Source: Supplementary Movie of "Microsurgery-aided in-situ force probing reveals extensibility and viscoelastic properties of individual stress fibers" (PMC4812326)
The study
The authors probe the mechanics of single peripheral stress fibres (actin-myosin bundles along non-protruding cell edges) in living REF-52 rat embryonic fibroblasts. Cells spread on 5 µm high fibronectin-coated PDMS platforms. A glass pipette opens a hole in the cytoplasm behind an edge fibre, leaving it attached at its two ends.

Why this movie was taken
It illustrates the force-probing step. A soft SU-8 cantilever (5 × 5 µm section), hanging vertically and so seen end-on as a dark square, is placed in the hole between fibre and cell. The fibre spans the gap between two arms of the E-shaped platform. Typically the motorised stage moves at about 5 µm/s over about 20 µm, perpendicular to the fibre, and is then kept still. Single transmitted-light view, no fluorescent marker; no drug is mentioned for this movie. The printed clock runs from 0.000 to 22.126, apparently seconds. Scale bar length is not stated for the movie. It is unsure whether frames were aligned to the substrate.

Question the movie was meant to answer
How does an isolated peripheral stress fibre respond to a sideways load from a cantilever?

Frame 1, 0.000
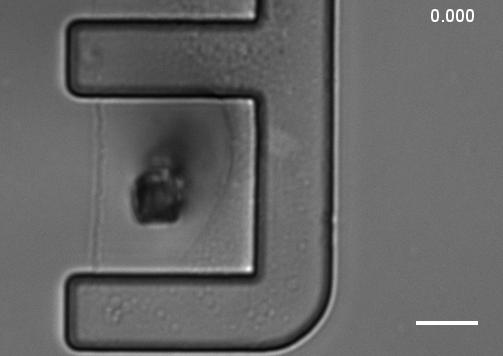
The system is one peripheral stress fibre of a living REF-52 fibroblast, still anchored at both ends but freed along its middle from the rest of the cell. Such fibres are bundles of crosslinked actin filaments with myosin II, whose motors pull the bundle taut against focal adhesions, here presumably on the fibronectin-coated arms. In an intact cell, the contractile cytoplasm behind the edge also pulls the fibre sideways, so free edges usually bow inward. The pipette-made hole removes that pull, so the cantilever can supply a known sideways load instead. How far the fibre bends, and how the force evolves once the stage stops, should report its tension, its stiffness and any viscous or active response.

At present the fibre is unloaded. It crosses the gap between the two arms as a thin, nearly straight strand, as expected of a bundle under tension with almost no lateral force. The cantilever tip stands in the hole, clear of the fibre. On the far side, a faint curved line probably marks the hole's cytoplasmic border, with granular cytoplasm behind it in the inner corner and over the platform. Without a label, actin, myosin and adhesions cannot be seen directly, and the strand may carry some membrane and cytoplasm too.

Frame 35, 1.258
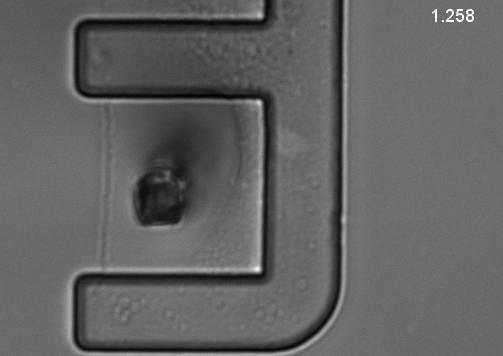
The fibre is still unloaded, but it is now being carried toward the cantilever. For about the first second nothing in the cell changes. Then, within the last roughly 0.2 s, the platform, fibre and granular cytoplasm shift together while the tip stays almost in place, so the stage has started and the view is not aligned to the substrate. The gap between fibre and tip narrows but remains open.

The fibre keeps its nearly straight course and does not visibly lag behind its anchors, so drag from the medium is probably too weak to bend a bundle held taut by actomyosin tension. The curved hole border also keeps its shape and its place in the corner, so the cell is simply riding along without deforming. Contact from this side would push the fibre outward, away from the cell body and opposite to the inward pull that cytoplasm normally exerts on it.

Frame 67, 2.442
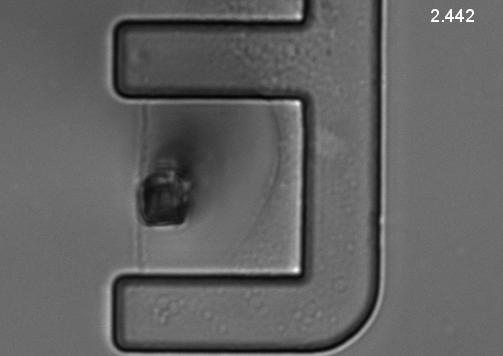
The fibre has just met the cantilever and is beginning to carry a sideways load. Until about 2.0 s it rides toward the tip with its anchors, still almost straight, and the tip stays put. Contact comes at roughly 2.0 to 2.3 s, after which the tip itself starts to drift the way the stage is moving. That drift shows the fibre pushing on the soft cantilever, and the fibre must feel an equal force outward, away from the cell body.

The fibre's bend is still slight: its middle lags only a little behind its anchored ends. A bundle under pre-existing tension would behave this way, because even a small change in angle turns part of that tension into a restoring force. Bending stiffness could also contribute, and so little deflection cannot separate the two. Neither end visibly slips along its arm. The hole's curved border keeps its shape and place in the corner, so the load appears confined to the fibre and its anchors.

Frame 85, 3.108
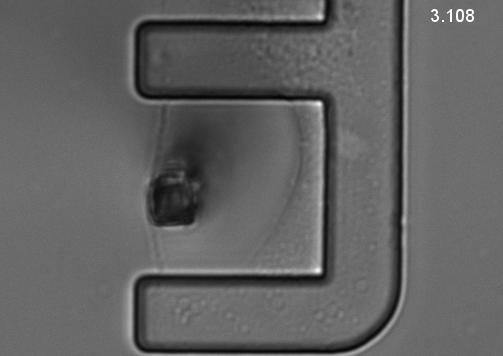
The fibre now carries a clearly growing load: its two free stretches bend around the cantilever into a shallow V pointing outward, away from the cell body. Its anchored ends ride on with the stage, while the tip follows at just under half that speed. Stage travel is thus shared between bending the cantilever and deflecting the fibre, and the force between them keeps rising.

Both stretches of fibre stay nearly straight, with the turn confined to the contact. This favours a taut cable over a stiff beam, weakening bending stiffness as the main source of resistance. Geometrically, the fibre has lengthened by only about 1%, so much of the restoring force probably comes from pre-existing actomyosin tension tilting against the tip, with stretching adding an elastic share.

Neither end makes a sudden slip along its arm, so the adhesions appear to hold. The hole's cytoplasmic border still moves with the platform without deforming. Viscous or active responses cannot be separated while loading continues.

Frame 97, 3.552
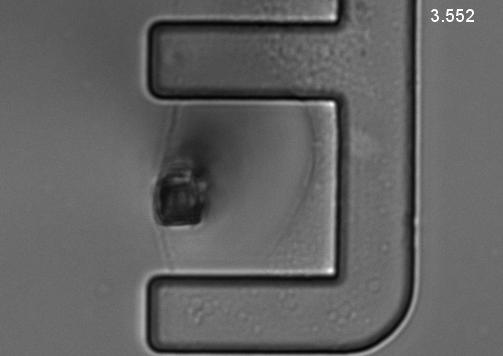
The fibre is still being loaded and answers by deepening its outward V, with no sign yet of yielding. Over this 0.44 s the platform again moves about twice as far as the tip. Cantilever force and fibre deflection therefore grow together: the fibre neither suddenly gives way nor stiffens strongly enough to drag the tip along at stage speed. That near-proportional response suits a bundle whose pre-existing actomyosin tension resists tilting, though the interval is too short to exclude a modest contribution from stretching.

Both stretches remain nearly straight as their angles steepen, and the fibre is now only about 2% longer than when straight. In so brief a time, myosin and crosslinker turnover probably change the bundle little, so it should act mostly elastically.

The fibre's crossing of each arm edge shifts outward a little as the tilt grows. An anchor lying slightly inside the edge, acting as a pivot, would do this without slip, although slow peeling could look the same. No tearing appears at either end. The hole's border still rides undeformed with the platform.

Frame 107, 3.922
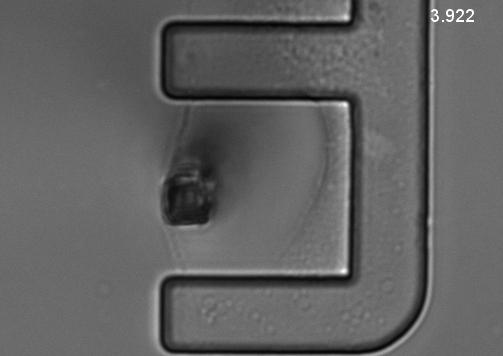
The fibre is still being loaded and still holds, and it has begun to resist more strongly. In 0.37 s its V deepens further as the platform carries the anchors onward, while the tip follows at nearly 60% of that speed, up from a little under half. Because the soft cantilever bends with the tip's travel, the lateral force is still rising, smoothly from frame to frame, with no drop that would signal rupture or an adhesion letting go. The larger tip share means the fibre takes up less of each step as deflection than before.

The free stretches stay straight on either side of the square tip, as expected of a taut actomyosin bundle. I estimate about 3% lengthening now. Stretched crosslinkers and actin could store that strain elastically and would raise the tension above its starting level, which would explain the stiffening; an internal viscous resistance to lengthening could add to it. Only a hold can show how much relaxes. The cytoplasmic border still rides along undeformed, so the load seems to run through the fibre to its anchors.

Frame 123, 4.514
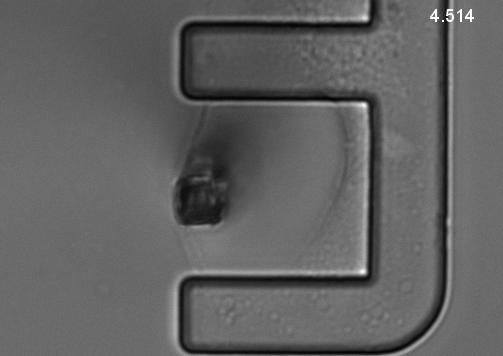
The fibre is still being loaded and goes on stiffening. Over 0.59 s the stage keeps carrying the anchors away, and the tip follows at roughly two thirds of that speed, compared with just under half soon after contact. The cantilever therefore takes more of each step, while the V deepens more slowly. Total lengthening is now about 4 to 5%.

A taut cable at constant tension would not stiffen as its angle grows, so the steady rise in tip share indicates that tension itself is increasing. Stretched actin, crosslinkers and bound myosin probably add an elastic force to the pre-existing tension. Friction between sliding filaments could contribute too, since the bundle lengthens faster per unit of stage travel as the V steepens.

The tip moves without any backward jump, arguing against rupture or abrupt adhesion failure, although the lower stretch is now faint. The cytoplasmic border rides with the platform, its curve unchanged, showing no visible spread of load into the cell body.

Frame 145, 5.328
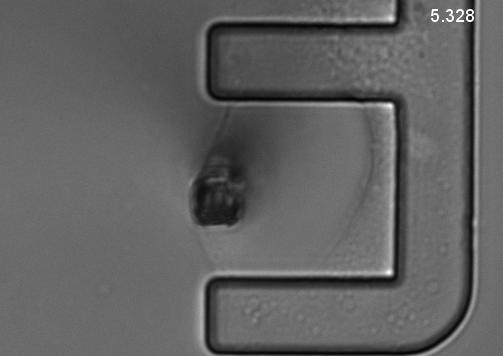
The fibre is still being loaded and still holds, without a sudden yield. Over 0.81 s the platform carries its anchors onward while the tip follows at a little over 60% of that distance, so both the cantilever force and the fibre's outward V keep growing. The tip's share has stopped rising: the early stiffening has levelled off, rather than continuing as the bundle stretches.

Lengthening is now roughly 6 to 7%, by geometry. Dividing the cantilever's bending by the tilt of the two stretches gives a relative measure of fibre tension, and this is still climbing, about a third above its value at 3.9 s. Tension at this stage is therefore probably the pre-existing actomyosin pull plus a growing contribution from strained actin and crosslinkers, with some filament sliding perhaps limiting the rise.

Both free stretches stay straight. Neither shows a kink or sudden slackening, so I see no sign of filament bundles parting or of adhesions letting go abruptly. The hole's cytoplasmic border keeps its curve beside the platform, so the cell body appears mechanically spared. Relaxation cannot be judged until the stage stops.

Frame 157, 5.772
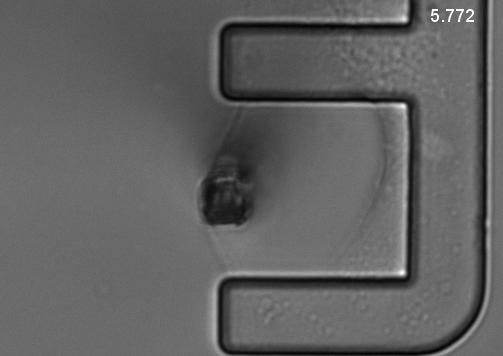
The fibre is still being loaded and still holds. Over 0.44 s the platform carries its anchors steadily onward and the cantilever tip follows at about two thirds of that distance, close to the share of the previous two steps. The lateral force and the outward V therefore keep growing together. Geometrically the fibre is now perhaps 7 to 8% longer than when straight, and its tension, judged from cantilever bending and tilt, is roughly one and a half times that shortly after contact. Strained actin and crosslinkers probably supply the increase on top of actomyosin tension.

The tip moves almost only across the fibre and hardly drifts along it, although it sits nearer the lower arm. This suggests that the two stretches pull on it with roughly balanced forces along the fibre, as a bundle continuous between its anchors would, though friction at the contact could hide a small difference. Both stretches stay straight. Their crossings of the arm edges have shifted outward in step with the tilt, which may be pivoting on anchors inside the edge or slow peeling; neither jumps. The hole's cytoplasmic border rides along with its curve unchanged. The stage has not yet stopped, so relaxation remains untested.

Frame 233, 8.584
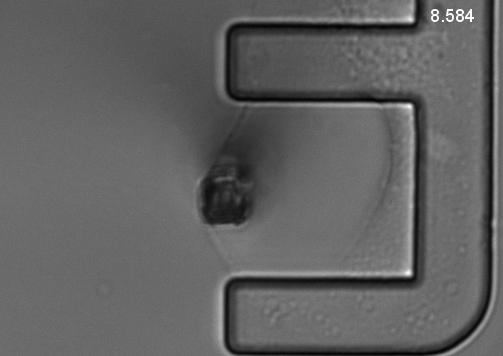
The loading phase has ended, and the fibre relaxes under a fixed stage position. The platform carries its anchors on briefly, then stops at about 6.0 s. The cantilever tip follows until then, but afterwards creeps back toward its rest position, fastest at first and mostly by about 7.2 s. The lateral force has fallen by roughly 6% from its peak while the fibre's outward V deepens, reaching about 10% lengthening. The platform itself settles back very slightly between 6.2 and 6.6 s, which accounts for only a small part of the tip's retreat.

A purely elastic bundle would have held the tip nearly still. Continued lengthening under falling force suggests a viscous element, probably crosslinkers and myosin heads detaching and rebinding, so filaments slide. The fibre's crossings of the arm edges also creep outward a little, so yielding at the attachments may contribute, as may the polymer cantilever. Most of the deflection force persists, so much of the bundle's tension is still carried. Active contraction strong enough to pull the tip forward is not seen. The hole's cytoplasmic border remains undeformed.

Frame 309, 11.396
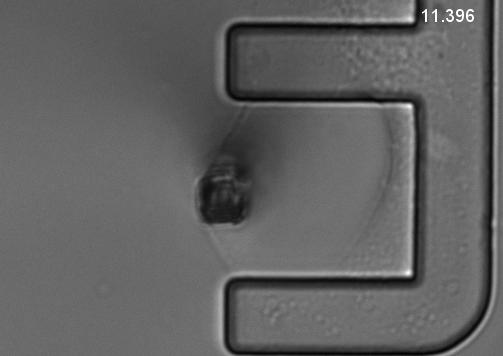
The fibre continues to yield slowly under its held load. Over 2.8 s the platform and the attached cell body stay put, while the tip creeps a little further toward its rest position, gradually and without jumps. The lateral force falls by about another 3% of its peak, much more slowly than in the first second of the hold.

The retreat unbends the cantilever slightly, so force falls even as the V steepens. Since force depends on tension times tilt, fibre tension itself must be dropping, while the bundle lengthens by perhaps another 0.5 to 1%. Crosslinkers and myosin heads letting go and rebinding, allowing filaments to slide, could dissipate stress on this timescale. The change is small, however: before contact the unloaded tip drifted by a similar amount within a second, and the tip now also shifts slightly along the fibre. Cantilever drift or creep, or further yielding at the attachments, could therefore explain part of it.

The free stretches stay straight, so substantial tension persists. Myosin shows no net recovery by pulling the tip back toward the platform, and the hole's cytoplasmic border is unchanged.

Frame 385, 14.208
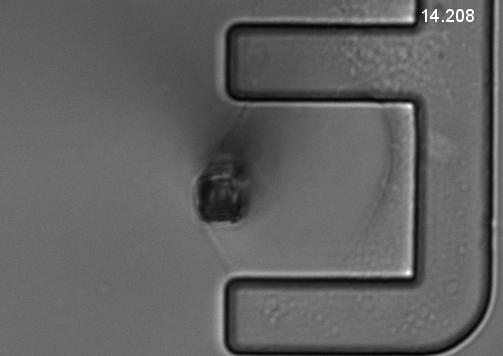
The fibre keeps yielding very slowly under the held load. Over another 2.8 s the platform stays still, while the tip creeps by about the same small amount as in the previous step. The lateral force is now some 12% below its peak, and the V steepens slightly, with extra lengthening of less than 1%.

Movement continues some 8 s after the stage stopped, with no clear plateau, so relaxation may have a component lasting many seconds beyond the quick adjustment at the start of the hold. Crosslinkers and myosin detaching and rebinding over a range of times would allow such gradual filament sliding. This slow part is less secure than the fast one: the tip also drifts along the fibre, in about the proportion it drifted before any contact, so a wandering cantilever base could supply a good share of it. Creep of the polymer cantilever or slight yielding at the attachments could look the same.

Both stretches remain straight, so the bundle is still taut and most of the load persists. Myosin has not drawn the tip back toward the platform, giving no sign of active reinforcement on this timescale. The hole's cytoplasmic border keeps its curve.

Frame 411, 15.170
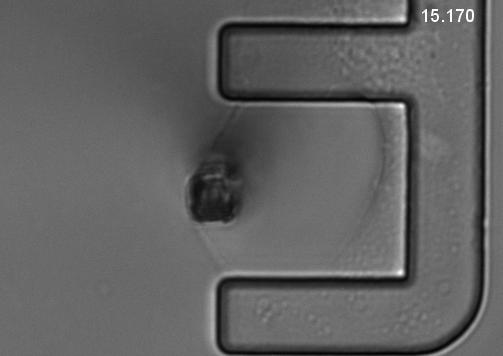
The hold has ended and the fibre is beginning to be unloaded. Little changes until about 14.95 s; then the platform starts back the opposite way, carrying the anchors toward their original positions. The tip moves with them toward its rest position, so the cantilever unbends and the lateral force falls.

The fibre stays draped around the tip with both stretches straight, so it remains under tension and is still pushing on the cantilever. Its outward V has barely become shallower: the tip covers roughly 94% of the platform's travel, compared with about 60 to 65% in the later part of loading. The fibre thus resists being let back far more stiffly than it resisted being stretched, so tension falls steeply while length hardly changes. This is how a bundle behaves if much of its extension during loading and the hold was flow rather than stored stretch, for example filaments sliding as crosslinkers and myosin rebound; a quick reversal then probes only its stiff elastic part. Shifted attachments at the ends would act in the same way. Only about 0.2 s of motion is available so far. The hole's cytoplasmic border rides along undeformed.

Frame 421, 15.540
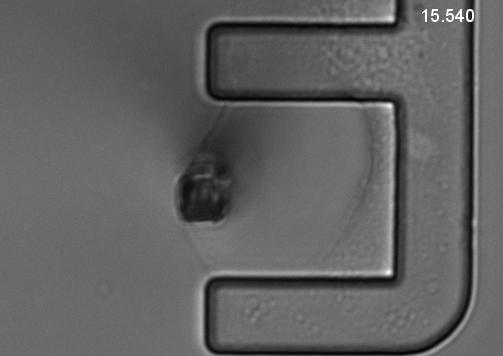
The fibre is still being unloaded, and its tension is falling while its shape barely recovers. The platform carries both anchors steadily back toward their starting side, and over this 0.37 s the tip retreats almost as far, roughly 90% of the platform's travel. The cantilever is therefore losing force, yet the outward V is only a pixel or two shallower, close to measurement error.

Lateral force is tension times tilt. With the tilt nearly constant, tension must be dropping within the bundle itself. The high tip share now persists beyond the first moments of return, which strengthens the case for hysteresis: the fibre gives back little length for a given loss of force. Filament sliding during loading and the hold, as crosslinkers and myosin rebound, would probably do this. Sticking of the fibre to the tip could mimic it.

Both stretches remain straight, so some tension persists, and neither anchor visibly slips. The hole's cytoplasmic border rides along undeformed.

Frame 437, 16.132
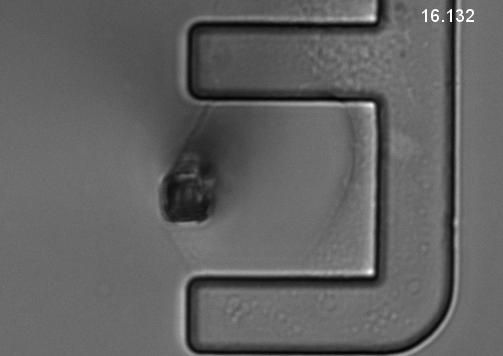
The fibre is still being unloaded, and its outward V is now measurably shallower, so some of its stretch is being recovered. Over 0.59 s the platform carries the anchors back steadily while the tip follows at about 85 to 90% of that distance. The tip therefore closes a few pixels on the line between the anchors, a change that was near measurement error in the previous step.

Most of the stage's return still unbends the cantilever, well above the roughly 60% share during loading. Force is thus falling faster than deflection, which further supports hysteresis. Stored elastic strain in actin and crosslinkers, together with actomyosin tension, probably shortens the bundle, while length gained by filament sliding is returned more slowly or not at all. Adhesion of the fibre to the tip could still contribute.

Both stretches remain straight, so the bundle is not slack. Neither anchor visibly slips, and the hole's cytoplasmic border keeps its curve.

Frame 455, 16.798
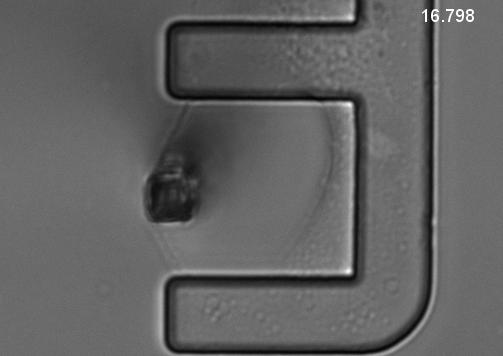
The fibre is recoiling more clearly as it is unloaded, returning more of its stretched length than in the previous step. Over 0.67 s the platform carries the anchors back steadily while the tip follows only about 70 to 75% of that distance, down from about 85%, so the outward V loses roughly a tenth of its depth.

Force and shape have now come far apart. The cantilever has given up about five sixths of its peak bending, yet the V keeps more than four fifths of its greatest depth; during loading, a V this deep went with nearly the peak force. Tension in the bundle must therefore be a small fraction of what it was at the same stretch on the way out. Filament sliding during loading and the hold, as crosslinkers and myosin rebound, would leave the fibre too long for its former tension, and yielding at the attachments would add slack. The recoil that has begun probably comes from remaining strain in actin and crosslinkers, with myosin shortening the bundle as the load comes off.

Both stretches still look straight, so some tension remains. The hole's cytoplasmic border rides along undeformed.

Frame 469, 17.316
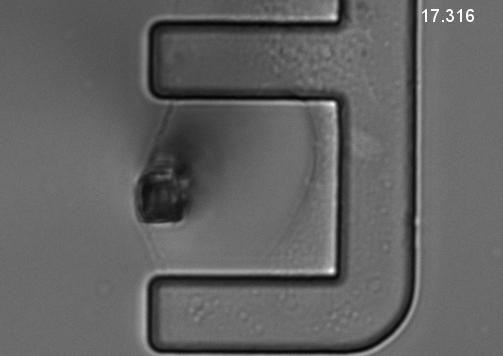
The fibre has almost stopped pushing on the cantilever although it is still strongly bent, so its tension is nearly gone. Over 0.52 s the platform carries the anchors back smoothly while the tip follows about half of that distance, its share dropping from about 60% to 45% within the step. The tip is now close to its rest position, with only about 3% of its peak bending left. The outward V loses roughly a seventh of its depth but keeps some 70% of its maximum, and the fibre is still about 5 to 6% longer than when straight.

During loading, the same tilt went with more than twenty times this force. The falling tip share therefore does not mean that the bundle has regained its loading behaviour; the fibre is simply giving up its last tension while remaining extended. Loading and the hold must have lengthened it, probably by filament sliding as crosslinkers and myosin rebound, with a possible contribution from shifted attachments, and myosin has not yet shortened it enough to pull taut.

Both stretches still look straight, so the bundle is not yet visibly slack. The hole's cytoplasmic border moves with the platform undeformed. How much of the lengthening is permanent can be judged only after contact ends.

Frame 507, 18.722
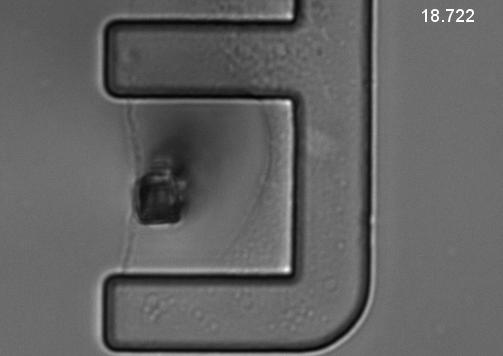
The fibre first goes slack while still bent outward, then shortens, and is finally carried through its straight course because its middle clings to the cantilever. The tip reaches its rest position by about 17.5 s, when the V keeps some two thirds of its greatest depth and the fibre is still about 3 to 4% longer than when straight. From then on the tip hardly moves, so the fibre exerts no measurable outward force. Its upper stretch loses its straight line and curves near the tip, as an untensed strand would.

The fibre nevertheless takes up this excess within less than a second, reaching a nearly straight course at about 18.1 to 18.4 s. Shortening by a few percent against almost no load could be delayed elastic recoil of actin and crosslinkers, myosin contraction, or both. When it is straight, both ends cross the arm edges clearly farther out than before loading, by about 6 to 7% of the span, so the attachments or the fibre segments beside them have peeled or slid outward.

A free fibre would now leave the tip, yet its middle stays at the tip's outer face while its ends move past, forming a shallow inward bend and drawing the crossing points partly back inward. Adhesion, perhaps through membrane or attached cytoplasm, is the likely reason. The hole's cytoplasmic border remains undeformed.

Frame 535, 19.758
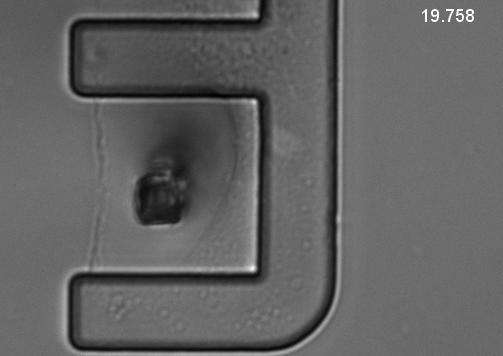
The fibre has come free of the cantilever and recoils part-way, but it does not straighten. Until about 19.1 s its middle stays at the tip's face while the platform carries its anchors onward, deepening the inward bend into a shallow V. The tip is tugged along only slightly, by little more than 1% of its peak bending, and slips back as a gap opens between about 19.15 and 19.4 s. The sticking is therefore real but weak. The inward bend falls by roughly a third to a half as the middle lets go.

The fibre pulled only feebly here, whereas similar deflections during loading displaced the tip strongly, so its tension is still far below the value it had on the way out. A shallow inward bow and slight waviness persist after the release, with just under 1% excess length. Fluid drag is a weak explanation: the fibre moved through the medium at a similar speed on the way to the tip without any measurable bow, and modelling of prestressed stress fibres finds viscous damping by the surrounding fluid minor unless they are long [PMC3325979]. Slack that myosin has not yet taken up, or a remaining thread to the tip too thin to see, fits better. Both ends remain attached, slightly drawn inward by the tug, and the hole's cytoplasmic border rides along undeformed.

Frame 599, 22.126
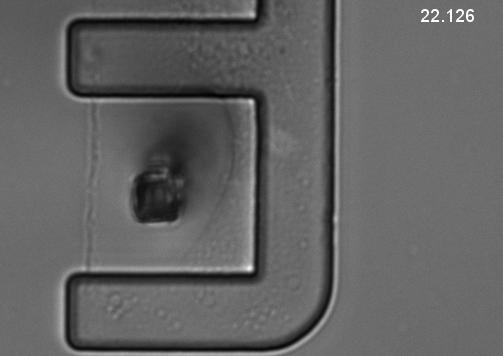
The freed fibre has settled back to a nearly straight course, so it has recovered almost all the length gained under load. The platform finishes its return at about 19.9 s, but the inward bow does not vanish with the motion. It persists for a further 0.1 to 0.2 s, then collapses mainly in two abrupt steps, at about 20.05 and 20.2 s, each within one frame, and creeps to straight over the following second.

A bow caused by fluid drag should relax smoothly once travel stops. Sudden steps point instead to hidden restraints letting go, perhaps fine membrane threads to the tip or sticking points where the fibre meets the arms; abrupt shortening within the bundle is also possible. Either way, enough tension remains to pull the fibre straight once it is free, supplied by elastic recoil, myosin contraction or both. Excess length is now only about 0.2%, hardly more than before loading, so lasting elongation of the free span is very small and any sliding was mostly reversed.

Both ends are still attached, but both cross the arm edges farther out than at the start, by about 3 to 5% of the span, so the attachments did not return fully. The hole's border is intact. The free tip now drifts slowly by about 4% of its peak bending, a reminder that late creep during the hold was near the limit of the method. Current tension cannot be measured without contact.

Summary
A peripheral stress fibre is an actin-myosin bundle held taut between adhesions; here its middle is freed from the cytoplasm. It first rides nearly straight toward the cantilever (stage moving from about 1.05 s, contact about 2.1 s). It then bends into an outward V as cantilever force rises. The tip's share of each stage step grows from just under half soon after contact to about 60-65% from 4.5 s, so the fibre stiffens at first and then keeps an even slope. The stage stops at 6.0 s with the fibre some 8-9% longer. During the hold the force falls about 12%, half of that by 8.6 s, while the V deepens slightly.

On the return (from 14.95 s) force collapses long before shape recovers. By about 17.5 s the cantilever is back at rest although about two thirds of the V's depth remains. The fibre then shortens under almost no load, is nearly straight at 18.1-18.4 s, sticks to the tip, detaches at about 19.15-19.4 s, and straightens fully after the stage stops (19.9 s), partly in two abrupt steps. Both ends finish attached slightly farther out on their arms, so part of the apparent lengthening may be yielding at the ends. Crosslinkers, myosin and adhesions were not visualised.

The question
This movie answers it largely in kind, not in number. Under a rising sideways load the fibre acts as a taut, extensible cable: straight stretches, no abrupt failure, and a tension that climbs by roughly half. It is also strongly dissipative. Cantilever bending is the same at 3.922 and 16.132, yet the V is almost twice as deep at 16.132; at the tilt reached at 5.328, force on the return is more than twenty times smaller. Unloading starts very steeply (tip share about 94%), so much of the extension was flow or end yielding rather than stored stretch. Filament sliding with crosslinker and myosin turnover would explain this. In other work, myosin crosslinking adds internal friction to stress fibres [PMC4559901], and fibres that are elastic for about an hour become fluid within seconds without zyxin [PMC5477492]. Despite the temporary slackness, the free span ends almost as short as it began. No active reinforcement appears during the hold. The slow creep after about 8.6 s is comparable to the drift of the unloaded cantilever and should not be trusted in detail. Without force calibration, repeats or myosin inhibition, this one fibre cannot yield tension, stiffness or viscosity values.

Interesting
1. The fibre loses essentially all measurable tension while still 3-4% too long (about 17.5 s), then removes this slack within a second. I am confident of both observations. Whether delayed elastic recoil or myosin does the shortening is open. Repeating the cycle with blebbistatin, and with slower or paused returns, would separate them.

2. Both fibre ends cross the arm edges about 6-7% of the span farther out when the fibre first straightens, and still 3-5% farther out at the end. The shift is secure; its cause is not. Adhesions, or weaker links beside them, may have peeled or slid, explaining some of the apparent yielding. Labelled paxillin and actin, imaged before and after loading, would test it.

3. The fibre's middle clings weakly to the tip past the straight position, pulling it by little more than 1% of peak bending, and the bow left after detachment collapses in sudden steps after travel has ended. Drag does not fit: no bow appeared on the outward trip. Fine membrane threads or sticking points at the arms might. The steps are clear, the threads speculative. A membrane dye and a passivated cantilever would distinguish these possibilities.

